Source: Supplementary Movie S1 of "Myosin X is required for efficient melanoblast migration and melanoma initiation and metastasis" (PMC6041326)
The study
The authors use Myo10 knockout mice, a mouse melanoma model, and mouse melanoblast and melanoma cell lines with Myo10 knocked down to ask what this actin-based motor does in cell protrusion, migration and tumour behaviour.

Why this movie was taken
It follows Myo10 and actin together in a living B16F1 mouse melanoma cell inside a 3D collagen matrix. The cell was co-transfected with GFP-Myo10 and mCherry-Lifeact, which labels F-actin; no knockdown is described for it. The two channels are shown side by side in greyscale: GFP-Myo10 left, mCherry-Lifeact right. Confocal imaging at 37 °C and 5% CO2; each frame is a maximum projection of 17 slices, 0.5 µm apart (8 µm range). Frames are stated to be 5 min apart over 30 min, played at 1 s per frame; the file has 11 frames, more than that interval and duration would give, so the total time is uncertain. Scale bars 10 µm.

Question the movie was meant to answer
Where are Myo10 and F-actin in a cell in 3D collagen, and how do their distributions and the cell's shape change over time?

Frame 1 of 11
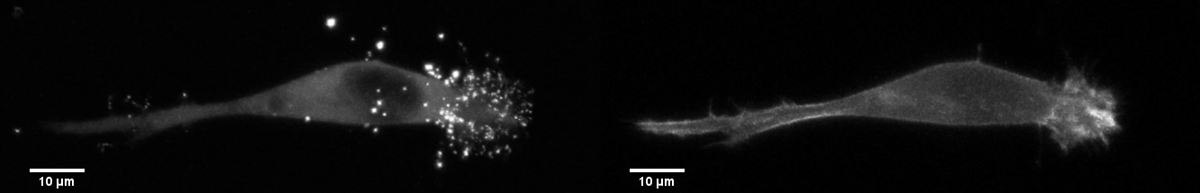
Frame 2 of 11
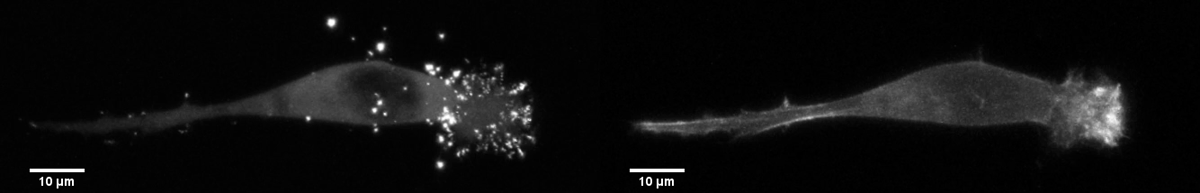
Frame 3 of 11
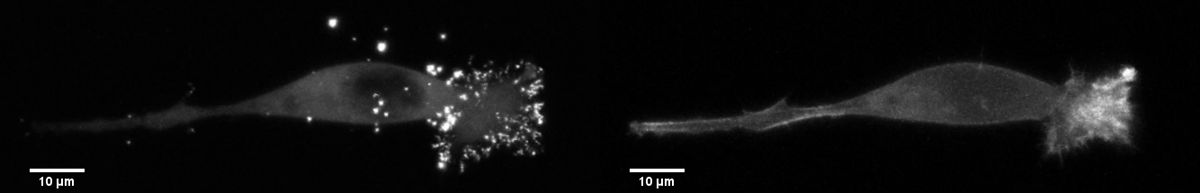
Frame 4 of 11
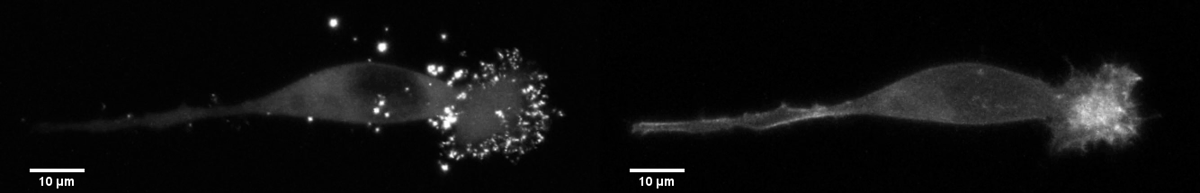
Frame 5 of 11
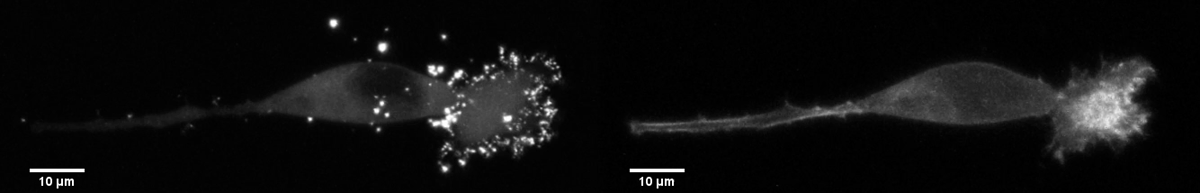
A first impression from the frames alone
Myo10 puncta stay fixed in space while the nucleus slides past them. Seen: these puncta keep their places throughout, while the nucleus advances about 4 µm (mostly frames 8-11) and the body retracts to the margin punctum. Established: Myo10 is known mainly for moving to filopodial tips and can bind integrins. Inference: a stationary pool under or over the cell body fits Myo10 held at matrix contacts, or at short filopodia pointing along the optical axis, either of which the cell could slide past. Residue on collagen or an overexpression aggregate is also possible.

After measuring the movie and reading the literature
Myosin spots stay put as the cell slides
In one melanoma cell in collagen, five out of five bright myosin X spots over or beside the cell body stayed fixed relative to spots outside the cell while the nucleus moved roughly 4 µm, so they are probably held by the gel; what holds them was not tested.

A migrating cell can only slide past something that its surroundings hold. First, the limits: this is one overexpressing cell, the second movie is the same recording, and depth, integrin, collagen position and protein exchange were not imaged. The cause of what follows is therefore inferred.

What is seen is firm. Measured against four spots outside the cell, 5 of 5 examined spots (the trio, a fourth over the nucleus, and the margin spot) stay within 0.13 µm through all 11 frames. The nucleus advances 3.8 µm by template match, mostly in frames 8-11. A low-texture nuclear block in GFP gave no net motion and the actin block gave 2.0 µm, so the distance is uncertain, but the nuclear edges move 4.0 µm at the rear and 2.7 µm at the front. Cytoplasm behind the nucleus also moves forward, 4.0 µm in GFP and 3.3 µm in actin, while the trio stays at zero. That control makes cargo carried inside the cell unlikely. Chance overlap is excluded: none of 90 front and tail spots is fixed, against 12 of 39 around the body, and shifted frames give almost none.

The trio is not special, and 27 of those 39 body-region spots are not fixed. The margin spot does more than meet the retracting edge: it is left about 2 µm outside. Actin in the gap matches neighbouring columns, but faint GFP lies on the cell side in frame 11, so whether it is a deposit or still linked is open.

Whether the trio is live is also open. C brightens more than twofold and dims again, changing in width as well, which clipping alone does not reproduce; focus change or a second spot could. Actin beside B is borderline against a null, and A, C and D have none. A nearby off-body spot vanishes and weakly re-forms in place, but it is a single case. Residue and cell-supplied anchoring are about equally likely for the trio.

The source paper already says that bigger puncta behind the leading edge were stable. Its figure marks such puncta only in the pseudopod, and its six rows look like frames 1-6, before the main nuclear advance. What is added is the measured passing of nucleus and cytoplasm and the stranded margin spot. The kind is known: integrin-held migrasomes stay where cells leave them, and MYO10 filopodia seed adhesions under an advancing edge. The original z-stack with collagen reflection and FRAP would decide.

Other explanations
1. Inert residue or membrane remnant on collagen. About 0.45 for the trio, 0.5 for M (was 0.75; the faint GFP on its cell side speaks against full detachment). For: off-cell spots X1, X3-X5 are equally fixed without actin. Against, C only: it rises and falls.
2. Internal vesicles or overexpression aggregates: about 0.12. The control was run: cytoplasm advances 18-22 px while the trio stays at 0. Cargo tethered to something static inside is not excluded, and a projection cannot give depth.
3. Drift or registration artefact: below 0.03. Shared drift was measured; 0 of 90 front and tail spots are fixed and the random-shift null is near zero.
4. Focus or stack-edge change behind C's brightening: about 0.3 for that point. A and C rise together while X3-X5 fall; without z it cannot be excluded.
5. Channel bleed-through behind actin at B: unlikely; clipped X1 gives 0.6-2.4 grey levels in the actin channel.

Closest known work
Nearest: PMC6041326 (source, opened): same cell, same stationarity of the bigger puncta. Left as new: 5 of 5 spots over and beside the body measured in an off-cell frame while the nucleus and cytoplasm pass, and one left about 2 µm off the edge.
PMC5674152 (opened in passages): integrin-held migrasomes remain where cells leave them; no Myo10, and no migrasome marker here.
PMC6345628 (opened in passages): stable MYO10 filopodia seed paxillin adhesions as the lamellipodium advances; 2D, not under the nucleus.
PMC11527427 (opened in passages): Myo10 spots can dissipate and re-form in place, resembling X2.
PMC5651867 (opened in passages): Myo10 gathers at nascent leading-edge adhesions.
PMC8456781 (opened in passages): MYO10 and integrin at filopodial tips; also cites retraction fibres.
PMC4643399 (opened in passages): adhesions stable over 1,500 s in 3D collagen; paxillin, no Myo10.
PMC10585809 (abstract only, not opened): vesicles shed from macrophage filopodia.

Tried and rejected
Threshold segmentation of the nucleus failed (2,592 to 42 px). Vacuole tracking failed and was replaced by block matching of the cytoplasm. Tracks of E and X2 after frame 7 jumped to other features; X2 was re-measured at its fixed site. The earlier statement that B's actin patch is clearer in the gel frame than the nuclear frame is withdrawn as evidence: 11.6 against a null 95th percentile of 11.3, with larger peaks at the window's edge in the nuclear frame. The earlier statement that M has no GFP link is withdrawn. Brightness as a test of covered versus outside spots failed: D and M also fall. X1's Gaussian fit is meaningless because of clipping.

